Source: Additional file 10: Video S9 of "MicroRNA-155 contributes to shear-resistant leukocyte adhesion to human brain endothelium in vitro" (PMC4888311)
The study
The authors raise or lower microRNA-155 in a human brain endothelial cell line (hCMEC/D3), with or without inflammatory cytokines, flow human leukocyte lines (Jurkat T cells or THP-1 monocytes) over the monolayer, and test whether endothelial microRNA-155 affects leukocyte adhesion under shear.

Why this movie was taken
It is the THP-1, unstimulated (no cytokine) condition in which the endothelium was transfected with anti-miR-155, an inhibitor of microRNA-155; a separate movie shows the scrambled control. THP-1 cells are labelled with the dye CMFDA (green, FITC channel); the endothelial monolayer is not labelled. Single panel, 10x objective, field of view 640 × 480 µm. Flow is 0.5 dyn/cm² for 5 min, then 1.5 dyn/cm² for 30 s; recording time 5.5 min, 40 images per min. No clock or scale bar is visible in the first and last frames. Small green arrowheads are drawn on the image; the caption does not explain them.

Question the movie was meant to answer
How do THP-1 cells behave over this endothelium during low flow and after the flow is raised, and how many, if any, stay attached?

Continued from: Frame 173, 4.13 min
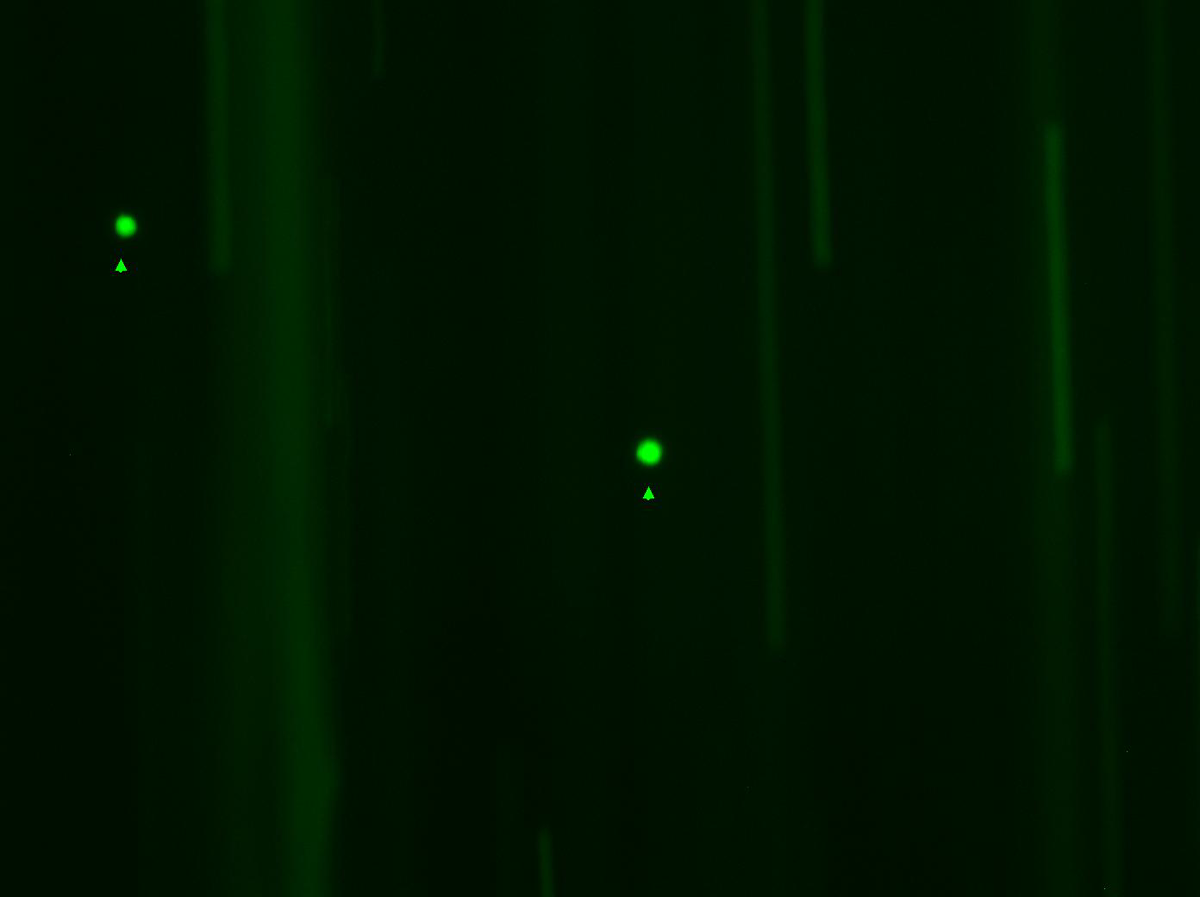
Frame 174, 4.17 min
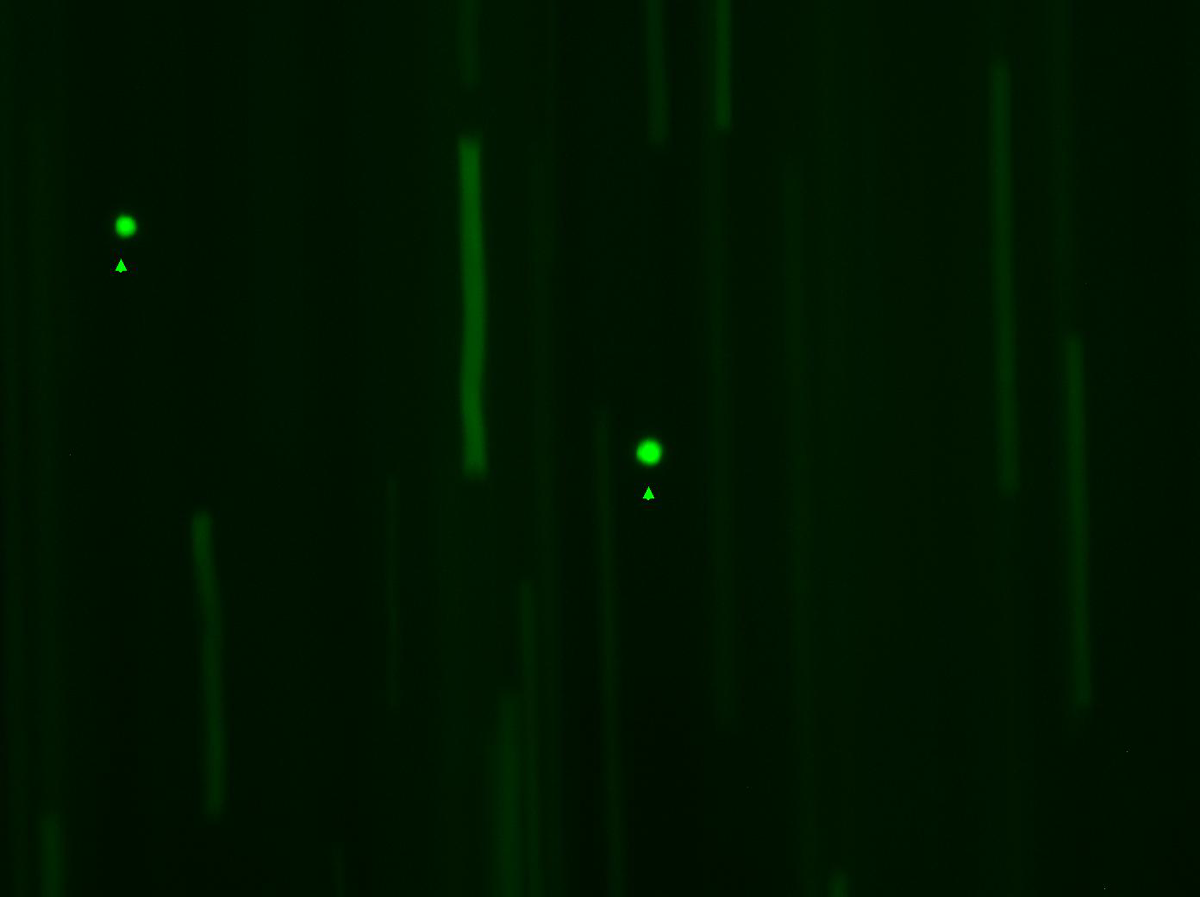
The endothelium keeps both monocytes and captures no third in these 2 s. The first has held for about 126 s without measurable movement. The second shifts by no more than about 0.5 µm; its recent slide would have carried it about 0.7 µm, so this is too short to tell a renewed grip from continued slipping. Both remain round.

Low flow still delivers plenty of monocytes: complete tracks span about 165–230 µm, and another cell passes within about 25 µm of the first bound cell without stopping. The brightest passing cell weaves sideways by a few micrometres over about 180 µm, while another shifts about 8 µm early in its track. Uneven endothelium or collisions could steer them, but neither track shows a local bright spot that would suggest a tether. The brightest cell travels about as far as dimmer neighbours, so heavier dye loading or better focus probably explains its signal; brightness between cells is therefore a poor guide to slowing.

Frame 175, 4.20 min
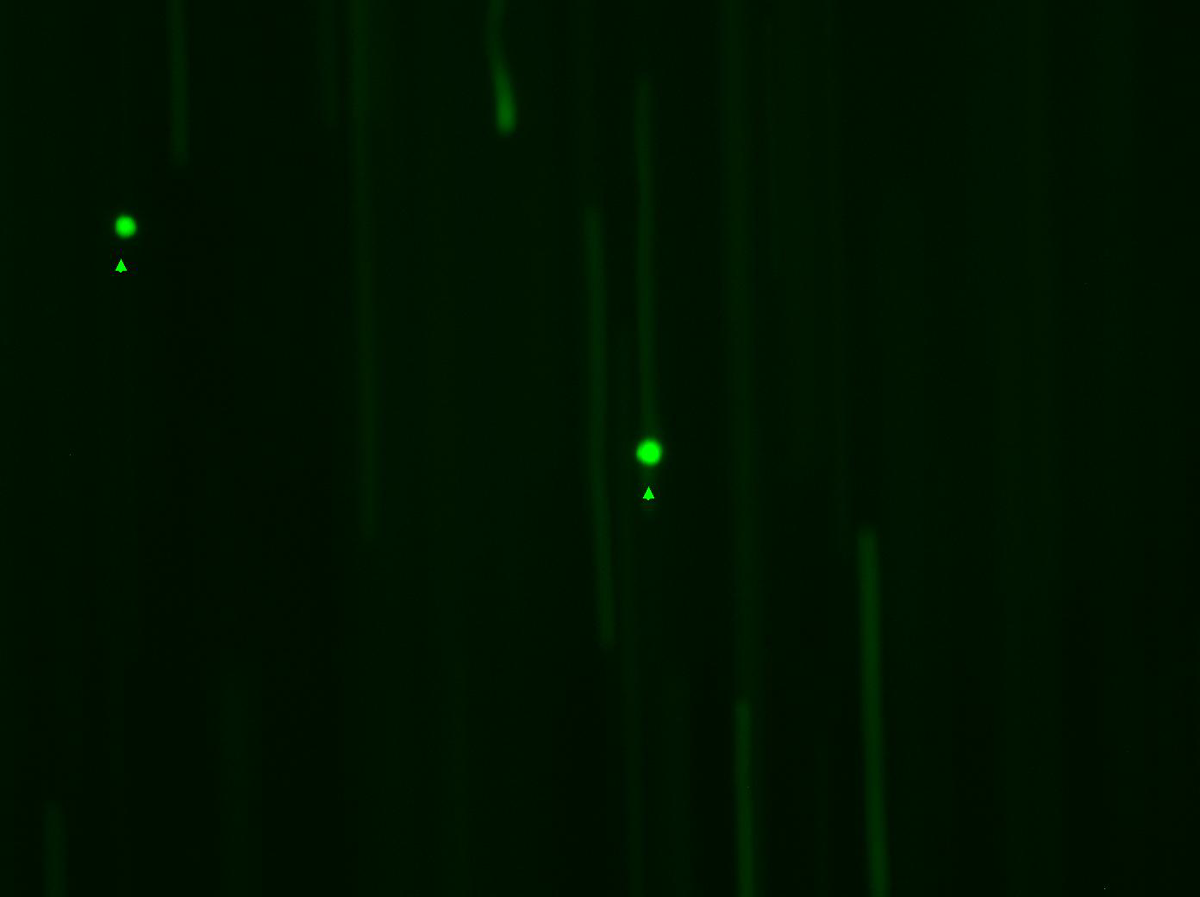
The endothelium may be briefly braking a third monocyte, though it has not captured it. This cell enters upstream, shifts sideways by a few micrometres, then leaves a clearly brighter stretch over the last 35 µm or so of its track. Unlike brightness differences between cells, a rise within one track suggests that the cell spent longer there, as a short-lived tether or contact with raised endothelium would cause. Sinking into focus or overlap with another cell could look similar. The signal is still elongated, so the cell had not stopped for most of the exposure.

The first monocyte has held for about 128 s. Another passes against or over it, its faint track reappearing just downstream. That track spans about 235 µm, matching a neighbour's about 25 µm to the side, so the bound cell neither visibly slows the passing one nor is displaced. The second bound monocyte shifts by less than about 1 µm, too little to tell grip from slip.

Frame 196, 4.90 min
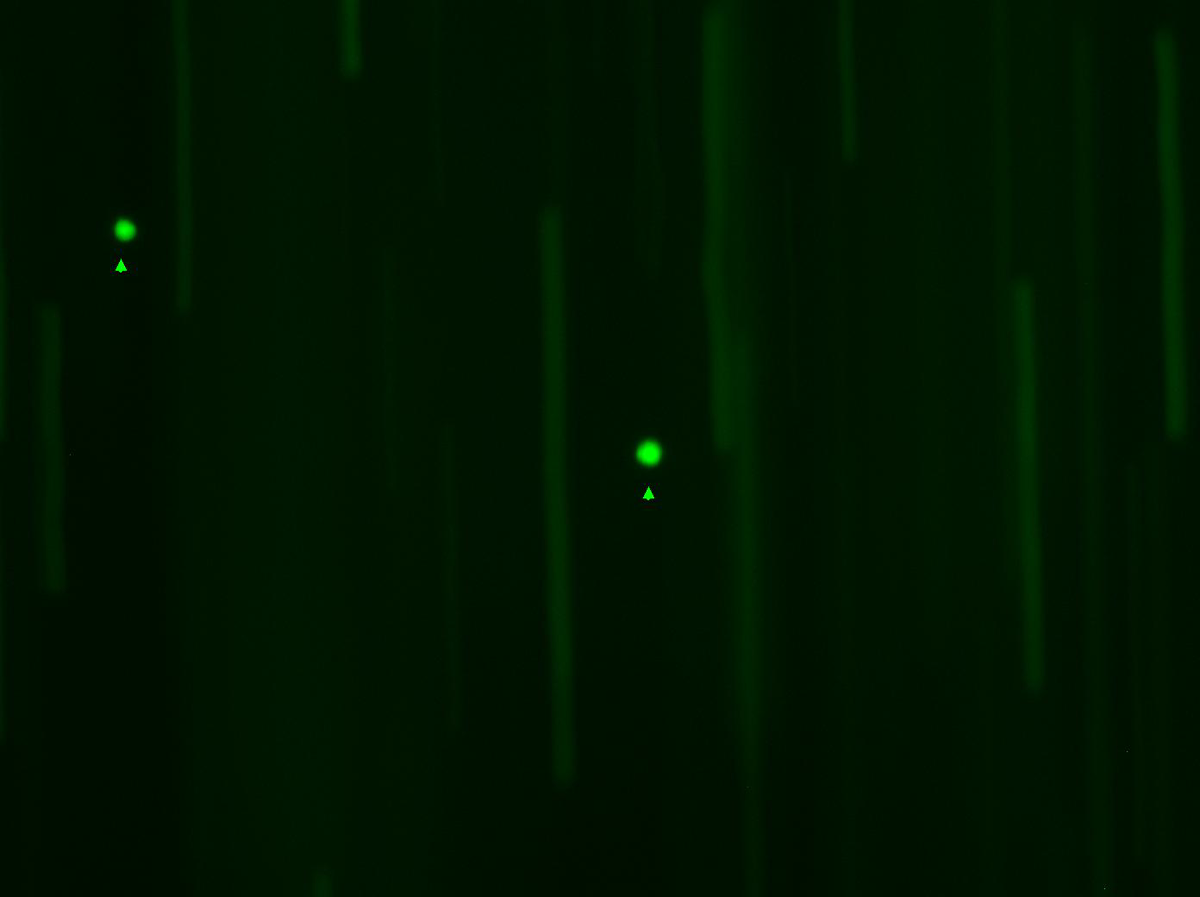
The endothelium keeps both arrested monocytes and lets the third go. The cell that seemed to brake leaves no bound cell behind, and a track in the same lane lies at least 275 µm farther downstream in the next image, so any tether was brief. The first monocyte has now held for about 170 s with only about 1 µm of movement. The second creeps only about 2 µm downstream in 42 s (0.05 µm/s), so its last slide was another temporary phase, probably ended as bonds were replaced as fast as they broke.

Another monocyte appears to skip across the endothelium. At 4.80 min its signal spans only about 45 µm, against roughly 110–310 µm for other complete tracks, with two brighter patches and a dimmer gap. In the next image a similar two-patch signal lies about 165 µm downstream in the same lane, and in the one after it reaches the field's downstream edge. That is about 80–110 µm/s overall, slower than free near-wall flow but too fast for steady rolling, and slower still within each exposure. Repeated short tethers fit this, although two cells travelling together could look similar. It is never held. Low-flow tracks continue, so the two attached cells have yet to show a response to higher shear.

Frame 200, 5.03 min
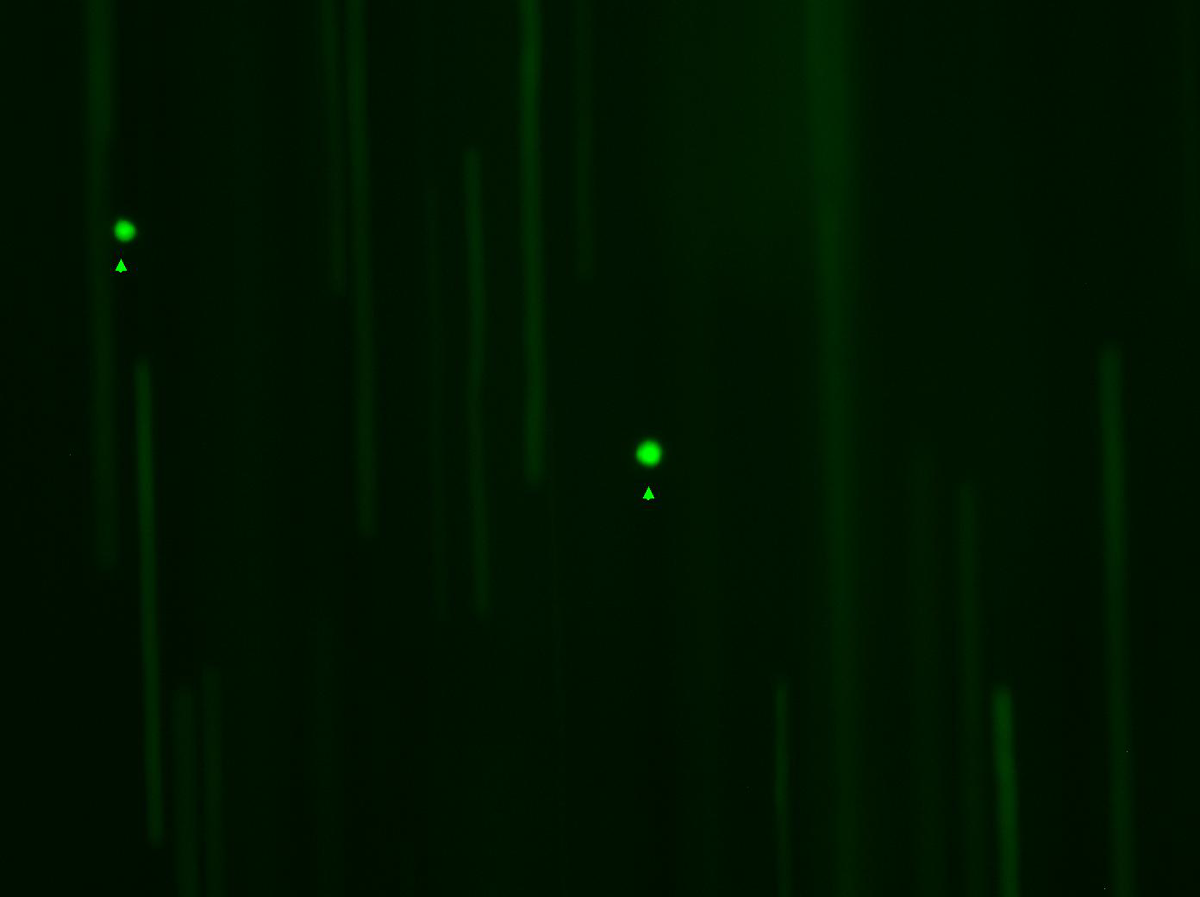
The endothelium keeps both monocytes and captures no third as the scheduled 5 min shear step passes, but the higher flow is not yet evident. Complete near-wall tracks still span about 235–255 µm, within the earlier range; tripled flow should stretch them toward or beyond the length of the field. The attached cells are therefore probably still resisting 0.5 dyn/cm², and the step may simply lag its nominal time.

The first cell has held for about 178 s without measurable movement. The second shifts by less than about 1 µm in 8 s, no faster than its recent creep, so its bonds appear stable for now. A monocyte passes almost against it without dislodging it or stopping.

A bright, wavering cell enters upstream, and a similar track in the same lane lies roughly 270 µm farther on in the next image. If they are one cell, it was not held, and its brightness is probably dye loading or focus rather than tethering.

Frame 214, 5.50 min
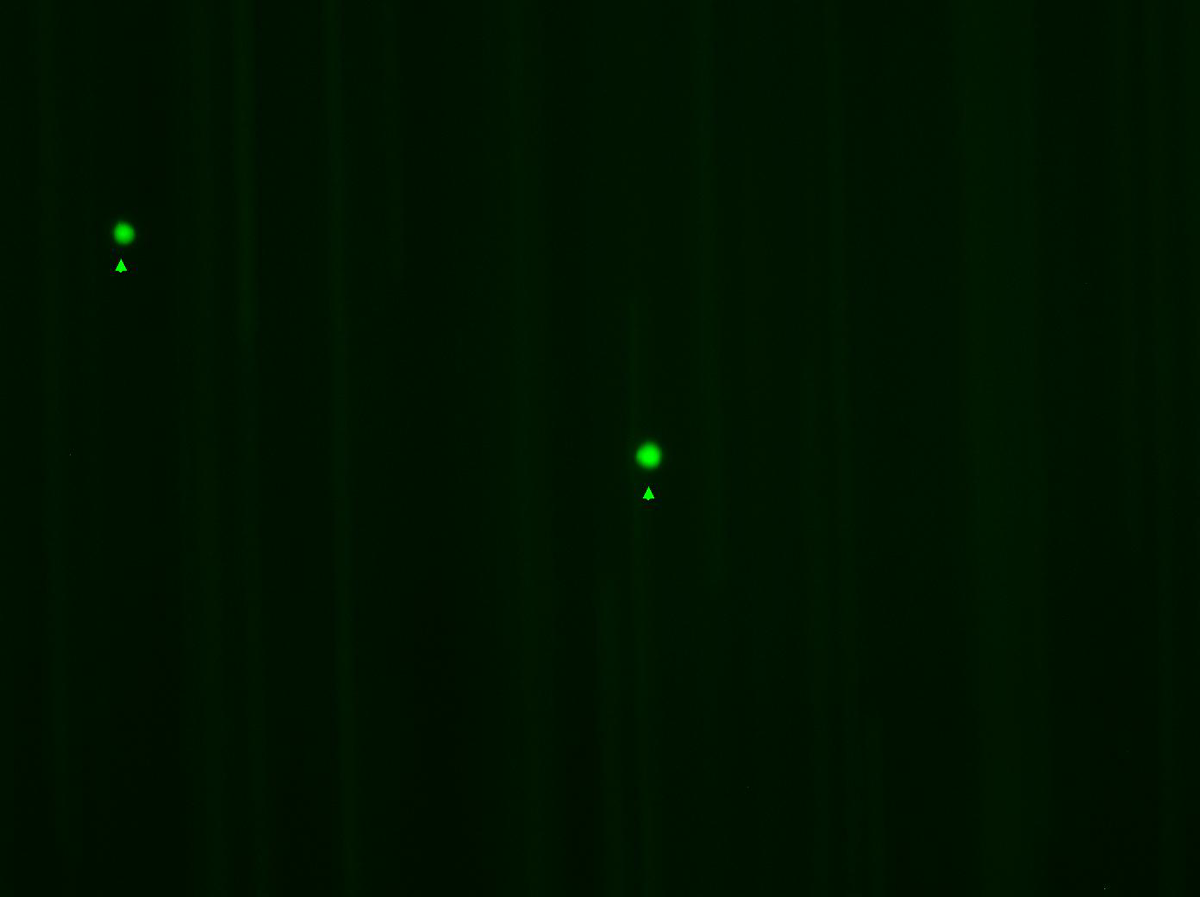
The endothelium keeps both THP-1 monocytes as faster flow finally arrives, so the final count is two attached cells. Complete tracks still span roughly 150–240 µm up to 5.47 min; in the last image they give way to dim streaks, several crossing most or all of the field, as expected from the rise to 1.5 dyn/cm². Flow also falters at 5.40 min: passing cells leave bright spots at both track ends, and cells higher up show as round blurs, so they paused within that image.

The attached cells should now feel about 150–240 pN of drag. Both shift about 0.9 µm downstream with the step, and both images stretch about 1.6 µm upstream during the pause, then recover. Springy attachments could do this, but equal shifts in two cells that hold so differently may simply be movement of the chamber. Both stay round.

At 5.30 min a passing monocyte shifts sideways and brightens at the same place as the one that braked at 4.20 min, although other cells use this lane without braking. A raised or sticky patch of endothelium is a likely cause, yet the cell does not stay. A bright knot in another track at 5.17 min could be a halt or two overlapping cells.

The bonds, whose molecules are unseen, survive the onset, but only one image of high shear is seen. Whether microRNA-155 inhibition contributed requires the scrambled control and replicates.

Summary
In this blood–brain barrier model, flow carries monocytes over brain endothelium. A cell stops only if near-wall contact lets enough receptor–ligand bonds form to resist drag. No labelled cell is recognizable at 0 min. From 0.20 min probable passing monocytes appear as streaks, and by 1.37–2.03 min one-cell-wide tracks show that many travel near the surface without stopping. The endothelium arrests its first monocyte at about 2.07 min and a second at about 2.33 min, the latter directly from fast flow. The first stays almost fixed. The second slips roughly 35 µm downstream, alternating faster slides (2.67–2.83 and 3.77–4.13 min) with near-stationary phases. Others pass close by, and a few are probably held or slowed for a fraction of a second (3.27, 3.80, 4.20 and 5.30 min) or skip across (4.80–4.87 min), but none stays. Flow falters briefly at 5.40 min; higher flow is evident only in the last image, and both bound monocytes survive its onset, still round. Baseline ICAM-1 or VCAM-1 engaging monocyte integrins may hold them, but no adhesion molecule is visible, and the sparse leukocyte adhesion to resting primary human brain endothelium was not reduced by blocking adhesion molecules (PMC4103843).

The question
Under low flow, most THP-1 monocytes travel over the endothelium without stopping, and two attach; both are present in the final image. The 2.03, 2.07 and 2.67 min frames show passage followed by capture. The 5.50 min frame gives the count, with each arrowhead just downstream of a cell, so they probably mark the attached cells. The movie clearly answers how many stay in this field, but only partly answers resistance to raised flow: the streak change supporting the step appears only in the last image, giving seconds rather than 30 s of testing. The matching unstimulated scrambled-control movie ends with one attached cell. One against two, in single fields, shows no reduction by the inhibitor but cannot settle whether microRNA-155 matters; replicate counts are needed. Times and rates follow the frame labels (2 s per image); at the stated 40 images per min, rates would be about a third higher.

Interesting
1. The second monocyte slips in phases, from about 0.05 to 0.7 µm/s, drifting about 7 µm sideways, while the first stays nearly fixed. Bond number may fluctuate, or the endothelium may be patchy; slow crawling is possible. The motion is well supported, its cause uncertain. Imaging labelled ICAM-1 and endothelial junctions beneath cells, with integrin blockade, would test this.
2. The second monocyte stops within one exposure without visible extended rolling. Pre-activated integrins could allow arrest with little selectin rolling. Confidence is moderate, because brief rolling could be missed. Faster imaging with VLA-4, LFA-1 or selectin blocking could distinguish these routes.
3. Several passing monocytes seem to pause or brake and release, two of them at the same place 66 s apart (4.20 and 5.30 min), and another keeps a slow, skipping pace through three images. Bond formation may be commoner than stable arrest, and some endothelial patches may be raised or stickier, making bond strengthening a limiting step that microRNA-155 might affect. Confidence is low to moderate, since overlap or focus can mimic braking. High-speed tracking of tether frequency, lifetime and site against scrambled controls would test it.

